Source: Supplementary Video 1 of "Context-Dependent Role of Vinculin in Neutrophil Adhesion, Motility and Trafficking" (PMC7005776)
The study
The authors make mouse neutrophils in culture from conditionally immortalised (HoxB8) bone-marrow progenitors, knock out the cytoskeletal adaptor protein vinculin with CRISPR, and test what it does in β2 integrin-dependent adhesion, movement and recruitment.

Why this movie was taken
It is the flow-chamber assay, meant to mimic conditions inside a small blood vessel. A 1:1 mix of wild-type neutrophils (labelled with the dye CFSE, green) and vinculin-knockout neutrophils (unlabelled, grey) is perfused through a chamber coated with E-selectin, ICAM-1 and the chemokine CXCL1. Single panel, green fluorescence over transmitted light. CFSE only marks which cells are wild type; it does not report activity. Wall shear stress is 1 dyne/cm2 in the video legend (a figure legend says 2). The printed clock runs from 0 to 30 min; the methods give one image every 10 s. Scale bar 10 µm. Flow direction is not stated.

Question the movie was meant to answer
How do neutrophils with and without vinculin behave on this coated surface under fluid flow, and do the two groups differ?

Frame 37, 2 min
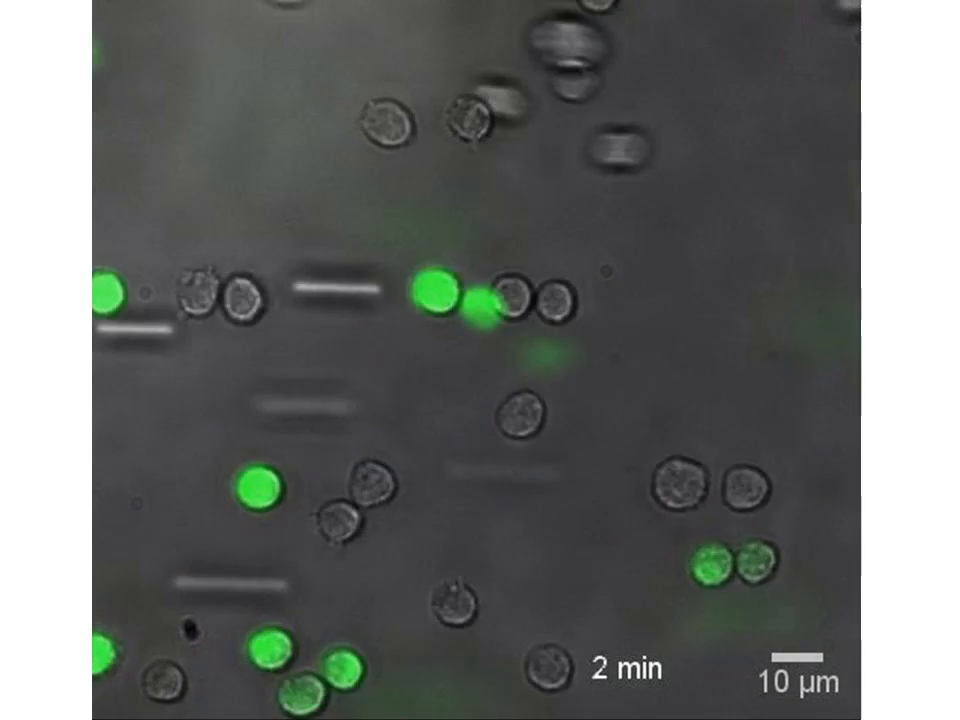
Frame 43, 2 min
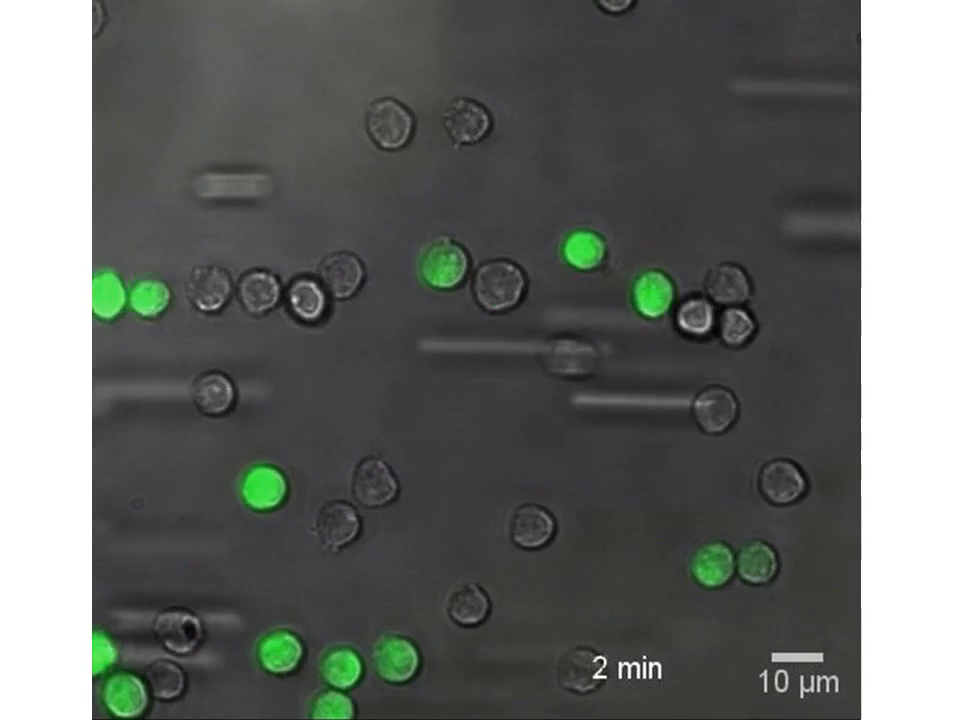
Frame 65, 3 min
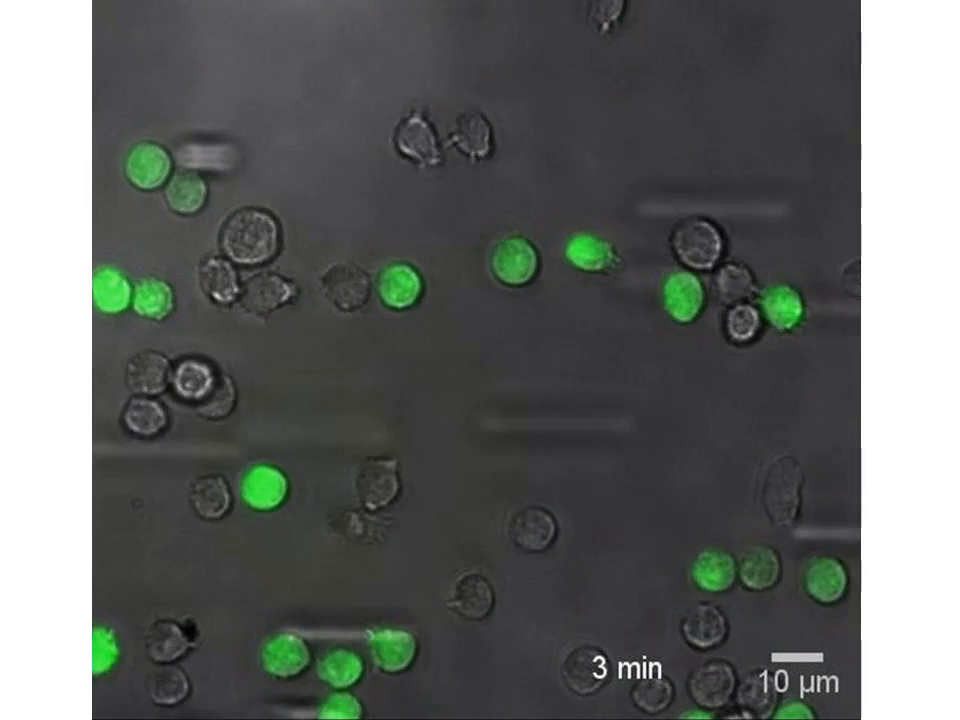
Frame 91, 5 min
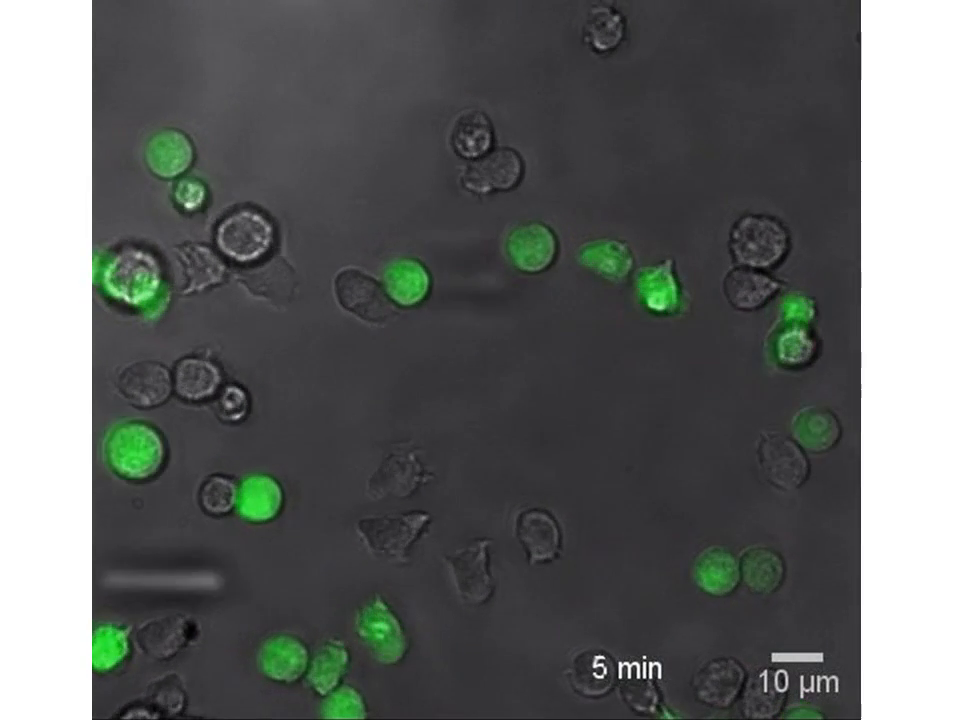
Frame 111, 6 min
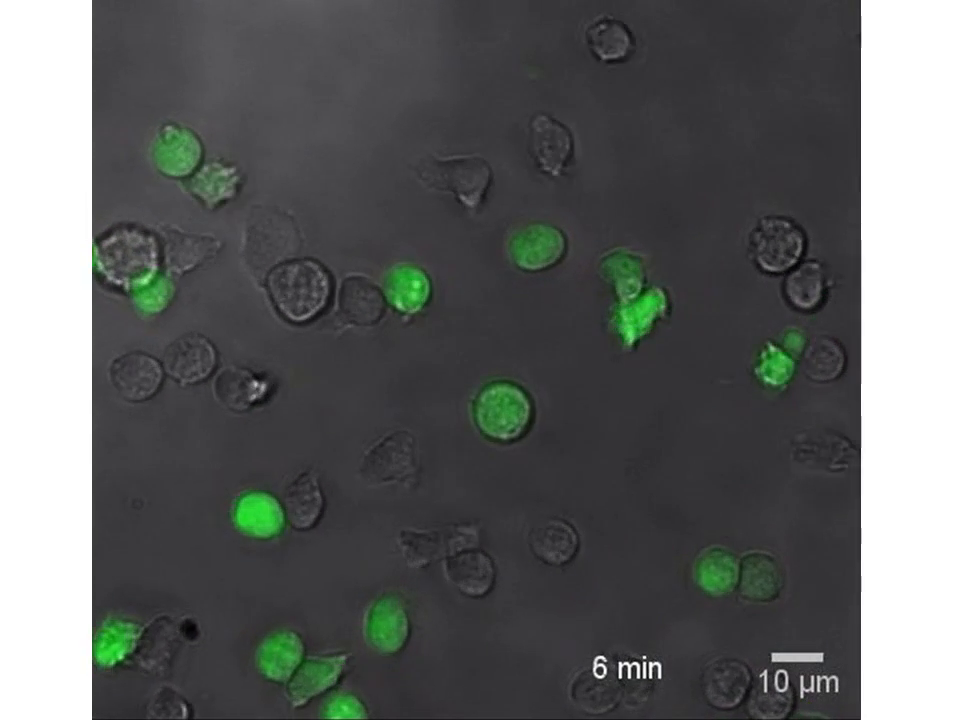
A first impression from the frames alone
A subset of wild-type cells stays anchored for most of the movie. Seen: the early doublet appears to remain at nearly the same spot from about 1 to 30 min, and the round inlet-side cell holds its place and round outline for roughly 19 min while neighbours crawl past. So exposure to coating and flow does not ensure polarisation. Inference: the small genotype gap in displacement may come from a larger immobile wild-type fraction rather than slower crawling by every wild-type cell, which would suit vinculin as an anchor. Against this, large unlabelled cells also stay in the outlet-side cluster for about 10 min, though supported by neighbours, and the round cells might simply be unhealthy or immature.

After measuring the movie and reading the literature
Both cell types include cells that stay put
In this one field, two normal neutrophils stay almost fixed for about 20 to 28 minutes while others crawl past, but a vinculin-lacking neutrophil also holds its place for about 16 minutes, and the clip cannot show that vinculin makes the difference.

The decisive tests cannot be run on this clip: there is one field, no viability or maturity marker, no change of shear and no dye swap. Why any cell stands still is untested.

The observation is half right. Of four wild-type cells the first reader named, two are fixed. The upper cell of the lower doublet stays within 3.4 µm of one spot for about 28 minutes. The round cell near the inlet edge moves 0.6 µm in 19.5 minutes. The second doublet cell swings about 9 µm round its partner and changes shape. The spiky cell is not anchored: it travels 26 µm and then 7 µm. The round cell had also carried a tail-like protrusion until about 11 minutes, before rounding up, so it had responded to the surface.

The first reader missed a vinculin-knockout cell beside it, with no green above background. It touches another object in only 10% of images, and in automatic tracking it stays within 5 µm for 17 minutes while changing shape. Lack of vinculin does not prevent a long stay.

Counts do not settle a genotype difference. Stays of at least ten minutes occur in 1 of 22 wild-type and 1 of 24 knockout tracks. At four minutes the numbers lean to wild type, 9 of 22 against 5 of 24 (p=0.20), but among mostly isolated cells they are 2 of 9 and 3 of 16. Other measures lean to wild type too: fewer wild-type cells move over two minutes, and wild-type pixels persist more at five minutes even without the named cells. These re-sample a few touching cells, and broken tracks hide long stays, including those of the doublet.

The paper's population data run against the anchor idea. Its only flow figure shows no significant difference, with wild-type displacement if anything larger, and short tracks in both genotypes. It concludes that vinculin is dispensable for crawling under shear. It plots averages and does not count immobile cells.

Non-crawling cells are known. In inflamed mouse venules 3% of wild-type and 20% of ICAM-2-knockout adherent neutrophils failed to crawl by a 5 µm criterion, and some crawling cells paused for about seven minutes. What remains new here is a few longer stays in one chamber.

My reading is ordinary variation between cells, seen in both genotypes in this field, with contact likely to matter for the doublet and poor health possible for the round cell. Only wild-type cells carry dye, so even a real difference could not be assigned to vinculin from this clip.

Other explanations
(a) Vinculin anchors a WT subset, about 0.08. For: the WT-leaning counts above, and more static adhesion and spreading in WT. Against: fixed KO cell E; the isolated-cell count 2/9 against 3/16; Fig. 3a-e. C is fixed while round rather than while spread.

(b) Poor health or immaturity of individual fixed cells, about 0.35 for C or A; compatible with the main reading. For: C rounds up and later has a roughened edge. Against: C showed a protrusion earlier and mostly keeps its dye (66 to 56); E stays active in shape. Not testable: no marker.

(c) Contact between cells, about 0.3 for the doublet. For: A and B touch throughout and B pivots round A; fewer WT long stays remain among isolated cells (9/22 to 2/9). Against as a general cause: C and E are mostly untouched (28% and 10% of images).

(d) CFSE rather than genotype, about 0.05. Only WT is described as dyed in the flow assay, so dye and genotype cannot be separated.

(e) Drift, repeated frames or tracking artefact, below 0.02 for A and C. Repeats were removed, dust is stationary, and the same tracker finds cells moving 30-48 µm.

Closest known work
PMC4007766 (opened), nearest known: adherent neutrophils in inflamed mouse venules. 96.8% of WT and 80.4% of ICAM-2 KO cells crawl, using a 5 µm cut-off, and some crawling cells pause for about 7 min on average. Same: non-crawling and pausing neutrophils, including WT, with genotype compared. Different: in vivo, ICAM-2 on the vessel wall rather than neutrophil vinculin. What is left as new here is only that one vinculin KO cell and two WT cells in one chamber stay longer, about 16-28 min.

PMC7005776 (source, opened): same assay; averages only.

PMC3603207 (opened, passages): scores the percentage of adherent cells that crawl; p38 inhibition lowers it without changing crawling velocity. Different: a drug, in vivo.

PMC8202084 (opened, passages): ARPC1B-deficient human neutrophils under flow stay mostly round, without polarising. Different: a gene defect, on endothelium.

Of the papers returned by the two vinculin searches, only the source concerned vinculin in neutrophils under shear.

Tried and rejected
First tracker failed on a code error, rerun in a check. Windowed displacement favours slower WT cells but re-samples the same cells; replaced by one value per track. Mask persistence checked with and without the named cells. The mean-shift track of B jumped to A and was replaced by two-seed tracking. D rejected as anchored. An isolated-cell dwell test was added last. No other movie exists for a repeat.

